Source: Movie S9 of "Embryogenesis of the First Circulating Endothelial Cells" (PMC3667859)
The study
The authors film living transgenic quail embryos, cultured outside the egg, around the stages when the heartbeat and blood flow begin. They use time-lapse imaging, labelling of chosen tissues and transplantation to study the origin and behaviour of cells of the early blood vessels.

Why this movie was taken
It is a close view of tributaries of the vitelline artery, at a much faster frame rate than the authors' usual 5 to 12 min per frame. The embryo is Tg(tie1:H2B-eYFP), with no other treatment stated: nuclei of cells expressing Tie1, a marker of endothelial cells also found in early blood-forming cells, fluoresce (shown in grey). Left panel: DIC, in which vessels and moving blood can be followed. Right panel: Tie1 H2B-YFP fluorescence of the same field; white arrowheads mark nuclei picked out by the authors. Wide-field microscopy, about 2 h, one frame about every 29 s; the clock is in hours. Scale bar 100 µm. The embryo's exact stage is not given. The round badge is a logo.

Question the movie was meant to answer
How do individual Tie1-YFP cells inside these vessels behave over time, relative to the vessel wall and the blood?

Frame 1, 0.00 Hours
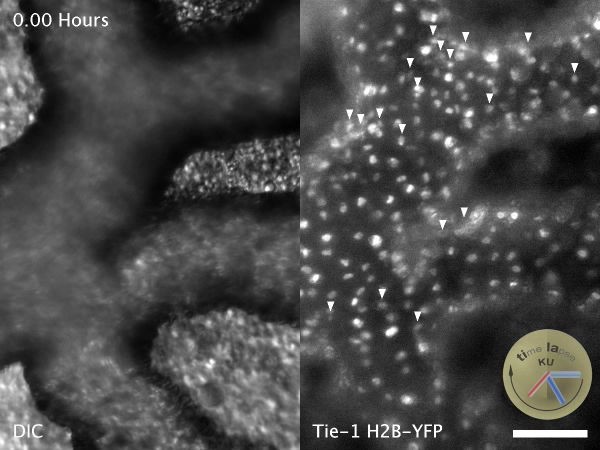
These are tributaries of the vitelline artery, branching endothelial tubes that carry blood between embryo and yolk sac. A thin endothelium encloses each lumen, and tissue islands separate the channels. Once the heart drives flow, plasma and primitive blood cells move through the lumen, and in other work the resulting shear stress helps remodel the early plexus into arteries and veins. Tie1-driven H2B-YFP marks nuclei of endothelial cells and also of some early blood-forming cells, so the label alone cannot tell wall from blood. Behaviour has to: wall cells should stay or creep along the endothelium, free cells should be carried off within a frame or two, and a cell changing between these states would show attachment or release.

At the start, the network is already open and branched: smooth, wide channels join around coarsely textured islands in DIC. Tie1-positive nuclei are scattered across the full width of the channels and also lie along their margins, while the islands are largely empty of them. Nuclei over the channel may sit in its roof or floor or inside the lumen, because wide-field imaging superimposes these layers. Many are compact and unsmeared, so they were probably nearly stationary during exposure, but one frame cannot establish flow or attachment.

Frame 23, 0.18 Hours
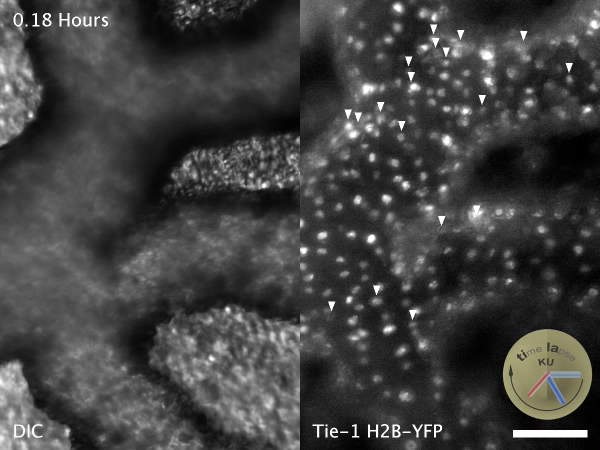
Most Tie1-positive nuclei behave as cells anchored in the endothelium while blood passes them. Over about 11 minutes, nuclei spread across the channels keep their neighbours and shift only slightly, largely together. Meanwhile the lumen texture in DIC changes from frame to frame, sometimes in streaks, while the islands keep their shape. This is consistent with moving blood, though the sampling is too slow to follow single blood cells. The compact nuclei over the lumen therefore probably lie in the vessel roof or floor. Circulating labelled cells would blur or vanish between frames.

A few marked nuclei also move relative to their neighbours. The clearest shifts about 15–20 µm along the border of the slender island, away from the junction and toward a bright cluster. Such slow displacement suggests crawling along the wall by active motility, perhaps biased by shear, rather than transport in the stream. Overlapping layers hide its exact depth. No marked nucleus is clearly released into the flow.

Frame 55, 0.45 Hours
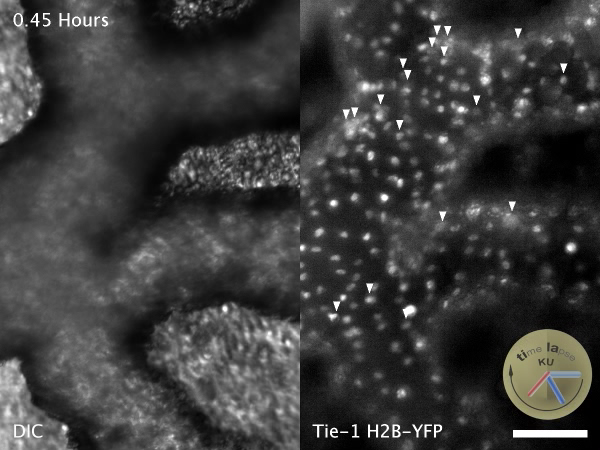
Some Tie1-positive cells in the wall now round up and brighten where they sit, while the endothelial sheet around them stays in place. An ordinary nucleus beside the lower island brightens over about 5 minutes from 0.19 h into a round body roughly 17 µm across, and it is still there at 0.45 h. A second, in the side channel, brightens more slowly from about 0.33 h around a nucleus already present. Such gradual brightening without an approach points to a resident cell rounding up or bulging into the lumen rather than a passing cell being caught. In earlier work on this line, nuclei entering mitosis are the brightest (PMC2939056), but their signal also gets smaller, so these wide bodies fit division only in part.

A marked nucleus at the outer wall of the junction does something different: it turns large and bright from about 0.23 to 0.41 h, then blurs within one frame, which may be a cell lifting off the wall.

Along the slender island, the marked cell parts from the stationary cluster and travels nearly 50 µm, over half of it between 0.36 and 0.41 h. That slow-then-fast advance fits weak bonds yielding to flow better than the steady crawling I suggested earlier. A few other marked nuclei creep about 10 µm relative to neighbours, in differing directions, probably by their own motility.

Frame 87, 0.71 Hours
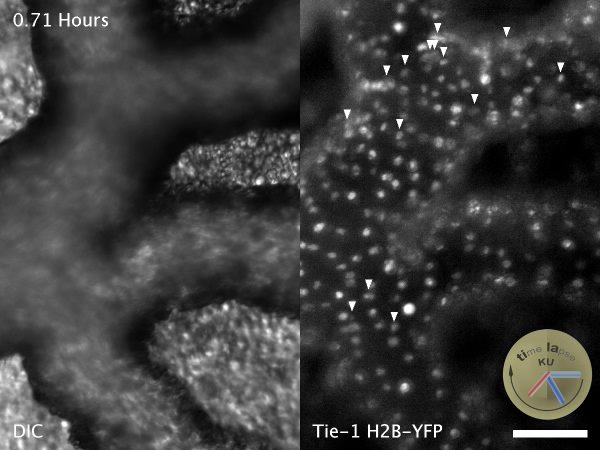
Two behaviours now separate more clearly: wall cells migrating within the endothelium, and loosely held cells leaving it at speed. Near the outer wall of the junction, two marked cells run into the uppermost branch. One slips about 10 µm by 0.51 h, jumps roughly 50 µm between two frames and is gone by 0.53 h; the other slips about 15 µm by 0.54 h, jumps close to 60 µm and then about 75 µm, and leaves the field at 0.55 h. No crawling cell moves like that, so their adhesions probably failed under flow. The marked cell that blurred at the junction wall starts up the same route, about 35 µm with one 15 µm step, and then rests.

Along the slender island, the previously tracked cell advances about 25 µm, mostly after 0.49 h, and is missing by 0.58 h. A second marked cell follows the same route by nearly 60 µm, over half of it between 0.62 and 0.65 h, and is then no longer followed.

In the lower channel, by contrast, two marked nuclei creep about 15–20 µm in opposite directions at roughly 1 µm/min, while one between them barely moves. Flow alone would not push neighbours in opposite directions, so active motility is the likely driver; in other work on this quail line, neighbouring endothelial cells also move in opposite directions within one vessel segment (PMC2939056).

The bright side-channel nucleus dims over several minutes and stays where it was, while a resident nucleus in the uppermost branch slowly brightens from about 0.6 h.

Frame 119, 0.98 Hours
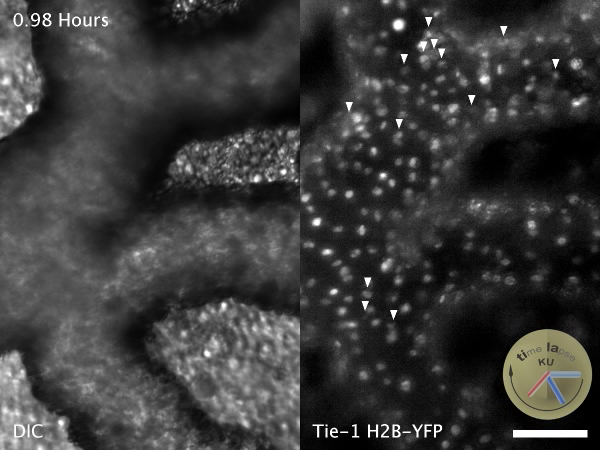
The endothelium holds its place while a loosely attached cell leaves it in stages. The marked cell that had climbed from the outer wall of the junction slips about 35 µm further between 0.72 and 0.77 h, jumps roughly 45 µm toward the uppermost branch in the next frame, and is gone after 0.78 h. Having brightened, blurred, crept, rested and then run, it gives the fullest view yet of a wall-held cell yielding to flow.

The large bright cell beside the lower island shrinks from about 0.75 h to a compact bright nucleus, which fades to an ordinary one by 0.98 h at the same spot. This slow return in place suggests one resident cell rounding up and flattening again. A separate cell leaving from above it is less likely, and mitosis is not supported by any daughter pair, though a change of depth is possible. The bright cell in the uppermost branch stays put.

In the lower channel, one marked nucleus advances steadily, about 18 µm in 16 minutes, past nearly stationary neighbours, consistent with crawling within the wall. Near the upper wall, two closely apposed marked nuclei separate by roughly 10 µm; division or simple crossing could have placed them together.

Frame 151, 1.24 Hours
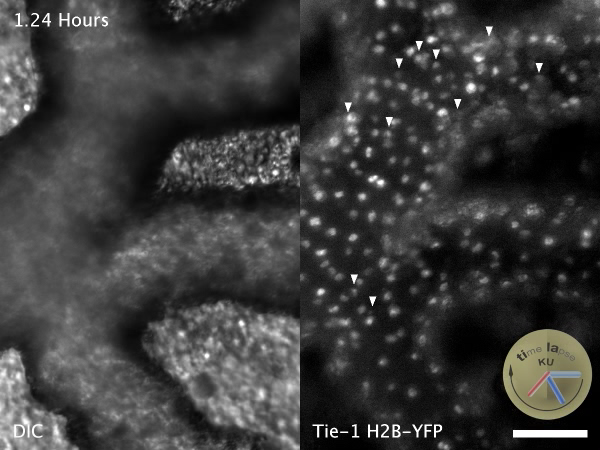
The vessel wall continues to lose loosely held cells while its own endothelial cells migrate within it. Near the upper wall, two marked cells that had barely moved now slip into the uppermost branch: one shifts about 20 µm between 1.06 and 1.14 h and is then no longer followed, and the other moves about 25 µm and leaves the field at 1.19 h. Neither shows a large jump, so release is possible but unproven.

Several nuclei brighten and round up where they lie, then return. The bright cell in the uppermost branch dims between 1.02 and 1.12 h to an ordinary nucleus. One in the trunk brightens within about 2 minutes at 1.07–1.10 h, one by the slender island over about 5 minutes, and both have faded by 1.24 h, leaving an ordinary nucleus in place. Reversible rounding or bulging of resident cells fits this better than capture from the blood; no daughter pair follows, and a local focus change remains possible.

In the lower channel, one marked nucleus moves steadily about 25 µm relative to its neighbours, near 1.5 µm/min, while the marked cell beside it barely moves. That is consistent with active crawling. The whole network drifts slightly, so only relative motion counts.

A tight pair of bright, compact nuclei persists in the trunk; they could be sister cells, but no division is resolved.

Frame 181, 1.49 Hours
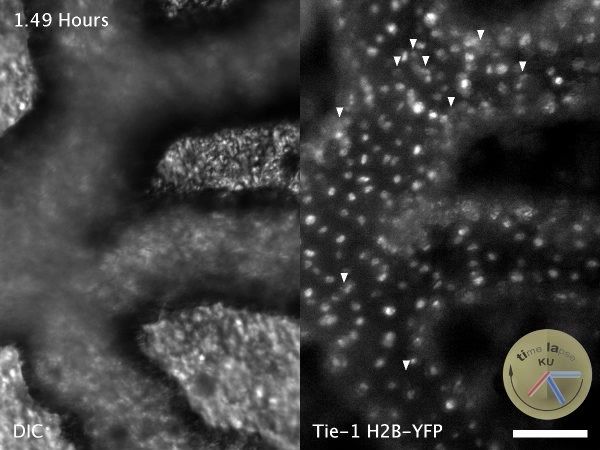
The wall shows cells giving way to flow in stages. One marked cell in the lower channel hardly moves at first, then advances roughly 10 µm per 2–3 minutes, pauses by 1.41 h, and accelerates into the lower side branch. It covers about 100 µm relative to the tissue, most of it after 1.41 h and near 20 µm/min at the end. The other marked cell in that channel stays with the wall. Such acceleration suggests adhesions failing step by step. This is the cell I called a crawler at 1.24 h, so its creeping preceded detachment.

At the junction, another marked cell creeps about 30 µm, jumps roughly 55 µm toward the upper channel between 1.46 and 1.47 h, and is gone in the next frame, so release is likely. These two cells leave the same trunk for different branches, as expected if blood enters by the trunk and divides, although flow itself is not measured.

A nucleus at the junction brightens gradually from about 1.31 to 1.39 h and stays bright, so it is probably a resident cell rounding up rather than one newly captured.

The tight pair in the trunk dims and loosens, which could reflect daughter chromatin decondensing or simply overlapping nuclei parting. Most of the endothelium holds its arrangement.

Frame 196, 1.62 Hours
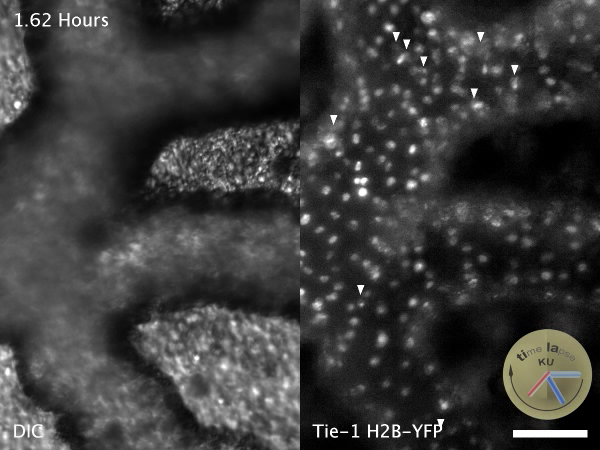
Several cells now move along the wall in jumps separated by rests, as if bonds to the endothelium break under flow and re-form. The marked cell in the lower side branch covers about 95 µm relative to the tissue: it surges at nearly 30 µm/min around 1.51–1.54 h, almost stops until 1.58 h, then moves again. Three other marked cells move little until about 1.57–1.59 h, then shift roughly 30–40 µm within about two minutes, while marked neighbours hold still. One heads for the uppermost branch, one along the upper channel and one down the lower channel. All lead away from the trunk, so their differing directions would suit blood dividing among the branches; their near-simultaneous start may mean a shared rise in shear, which is a guess.

The lower-channel cell brightens strongly for about two minutes from 1.56 h, just before it begins to move. It may have rounded up as its adhesions loosened.

Elsewhere rounding seems to reverse in place: the bright junction cell dims between 1.57 and 1.61 h to an ordinary nucleus, and a nucleus beside the trunk pair brightens by 1.54 h and stays bright.

That pair is bright and compact again, which weakens my chromatin-decondensation idea and favours changing focus or overlap.

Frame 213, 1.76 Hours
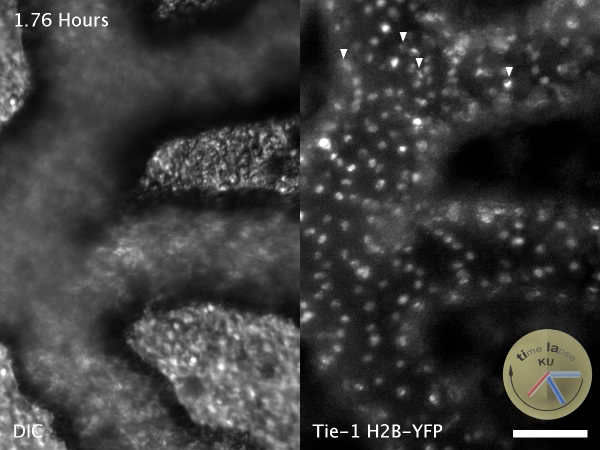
Loosely held cells leave the wall in several branches within minutes, while the endothelium keeps its arrangement. The three marked cells that had just begun to slip are all gone after 1.63 h: one jumps about 75 and then 55 µm between successive frames along the upper channel, one about 40 µm down the lower channel, and one moves 25 µm further into the uppermost branch. A fourth creeps about 35 µm along the upper channel from 1.62 to 1.69 h, jumps roughly 55 µm in one frame and is no longer followed by 1.71 h. A fifth holds at the outer wall of the junction until 1.72 h, slips about 20 µm, then jumps some 75 µm along that wall by 1.76 h, while the bright nucleus next to it does not move. Rest, slip and run suggest last adhesions giving way, and every run leads from the trunk into a branch. Identity across the largest jumps rests on the authors' marks.

The marked cell in the lower side branch almost stops after its earlier run, probably re-attached, and is no longer followed by 1.76 h, when it lies at the edge of the field.

In the trunk, the large bright cell shrinks to an ordinary nucleus between 1.64 and 1.69 h, and one member of the tight pair is lost at about 1.66 h. I had considered the pair sister cells; overlap of separate cells now seems as likely.

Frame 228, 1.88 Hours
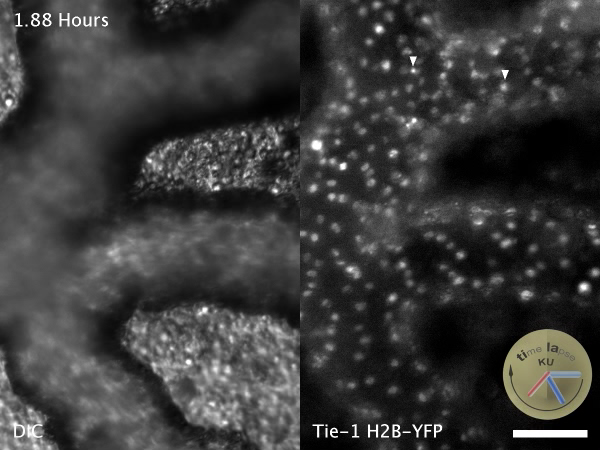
The wall mostly holds still, and one of its nuclei breaks into separate bright bodies. Just off the tip of the slender island, a bright, compact nucleus stays single until about 1.84 h, becomes elongated and three-lobed by 1.86 h and shows as two unequal small spots about 10 µm apart by 1.88 h. Separating chromatids could look like this, but the extra lobe and unequal sizes fit fragmenting chromatin or overlapping cells at least as well. A nearby trunk nucleus also becomes lobed.

In the side channel beside the lower island, a faint nucleus brightens steadily from about 1.79 to 1.88 h, first as a bright bar within a dimmer halo and then as a round body. That is change in place rather than an arriving cell, and the bar would suit condensed chromatin. The bright cell at the junction's outer wall persists but begins to fade.

Two marked cells keep pace with their drifting neighbours. Two others are no longer marked by 1.80 h: the one that had just jumped along the outer wall disappears after 1.76 h, completing what looks like release, while the other is lost near the upper wall without a visible jump, so its release is unproven.

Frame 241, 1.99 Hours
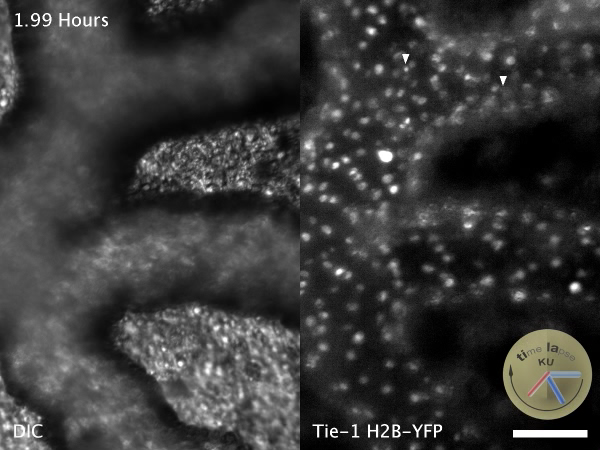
The endothelium keeps its arrangement near the end of the movie while individual cells in it round up and flatten again. The bright cell at the junction's outer wall fades over several minutes, most clearly between 1.89 and 1.94 h, leaving an ordinary nucleus in place. A lobed trunk nucleus roughly 90 µm away brightens from about 1.91 h and by 1.96 h is a large, very bright body, nearly 20 µm across, which then becomes oval. Because it builds up over the nucleus already there and no cell is seen arriving, rounding of a resident cell is more likely than capture; mitosis or cell death could each cause it. The large cell in the side channel keeps pace with its neighbours, so it is still attached.

The small spots near the slender island's tip separate no further and draw slightly closer, and the lower one is itself lobed. That argues against anaphase and favours fragmented chromatin from a dying cell, or overlapping cells.

One marked nucleus drifts with the tissue, while the other creeps a little under 10 µm relative to it, consistent with migration along the wall.

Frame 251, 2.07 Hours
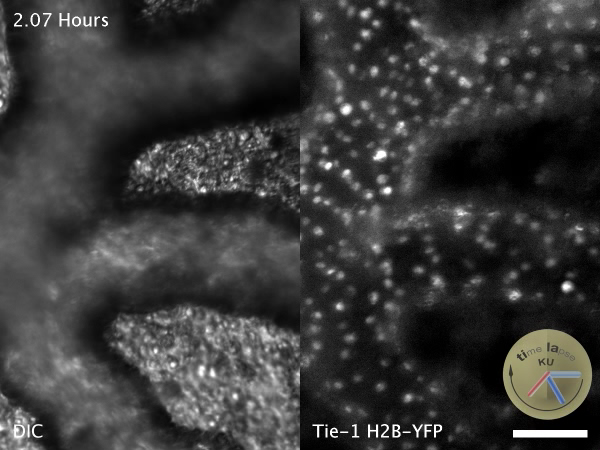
One marked cell again gives way in stages as the movie ends, while the wall around it stays put. In the upper channel it holds almost still until 2.01 h, shifts about 10 µm by 2.03 h, then jumps about 35 µm farther along the channel between two frames and pauses. Weak bonds failing under flow explain this slip-then-run better than crawling. Whether it was finally released is unknown, because both remaining marks end together after 2.05 h. The other marked nucleus moves only a few micrometres relative to the tissue, as wall cells do.

The large bright body over the trunk shrinks between 2.01 and 2.05 h, leaving an irregular, lobed nucleus, which leaves mitosis or cell death open. Another nucleus, at the outer side of the trunk, brightens over about 2 minutes from 2.01 h and stays bright. Since an ordinary nucleus was already there, it is probably a second resident cell rounding up, not the first cell re-attaching.

The small spots near the slender island's tip dim and run together into an irregular nucleus, so division there is not supported. The bright side-channel cell stays attached.

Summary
Tributaries of the vitelline artery are endothelial tubes carrying blood around tissue islands. Fluctuating DIC texture suggests flow throughout, although single blood cells cannot be followed. From 0 to 2.07 h most Tie1-positive nuclei kept their neighbours, as wall cells should. The whole network drifted about 50–75 µm without obvious change in layout, so only relative motion is informative.

A minority behaved differently. Some crept at about 1–1.5 µm/min past stationary neighbours (0.45–1.24 h), probably by crawling; one of these later ran. Others slipped, rested and ran. Ten of the 18 marked cells jumped about 35–75 µm between consecutive frames at least once, for example at 0.52, 0.55, 0.78, 1.47, 1.62–1.63, 1.70, 1.76 and 2.04 h, and most were then lost at once. Every run led from the trunk into a branch. Resident nuclei also became large, round and bright over minutes and returned within several minutes to about 45 minutes (longest about 0.2 to 0.95 h). One nucleus near the slender island broke into unequal spots at 1.86–1.88 h; division was not confirmed.

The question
The movie answers partly. Most Tie1-positive cells stay with the vessel wall; some creep within or along it, and a subset moves in jumps and probably enters the blood. The best evidence is slow slipping followed by sudden acceleration and loss while neighbours stay still, most strikingly five cells between 1.61 and 1.76 h. The arrowheads fall from 18 at 0.00 h to 14 at 0.71, 9 at 1.49, 4 at 1.76 and none at 2.07 h. They mark chosen cells, some losses follow no visible jump, two cells leave at the field's edge, and the last two marks end together, so this is no release rate. Identity across the large jumps rests on the authors' marks. Wide-field depth overlap leaves release, refocusing and position in the wall unresolved; no entry of a cell from the blood is shown.

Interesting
1. Cells slip, rest and run before disappearing, and the runs diverge into the branches as flow from the trunk should. This could mean stepwise bond failure, or endothelial or blood-forming cells rolling along the wall. I am fairly confident of the motion, but not of cell identity. Test with fast confocal imaging of membrane and blood-cell markers, stopping flow or blocking integrins.

2. Nuclei swell into bright bodies 13–18 µm across and then fade in place (0.19–0.95, 1.05–1.24, 1.91–2.05 h). Gradual onset on a resident nucleus argues against capture from the blood. Rounding, mitosis, cell death or local refocusing could explain it. Two marked cells brightened before moving off (0.23–0.41 and 1.56–1.59 h), so rounding may sometimes precede release; confidence in that link is low. Test with mitosis and death reporters and optical sections.

3. Neighbouring wall cells creep in opposite directions (0.45–0.71 h) while others stay still, as reported for this quail line elsewhere (PMC2939056). Endothelial cells may differ in motility or response to shear; in mouse retina and zebrafish they orient and migrate against flow (PMC4401640). I am moderately confident of active movement. Test by tracking nuclei with tracer beads to map flow, then altering heart output or inhibiting actomyosin.

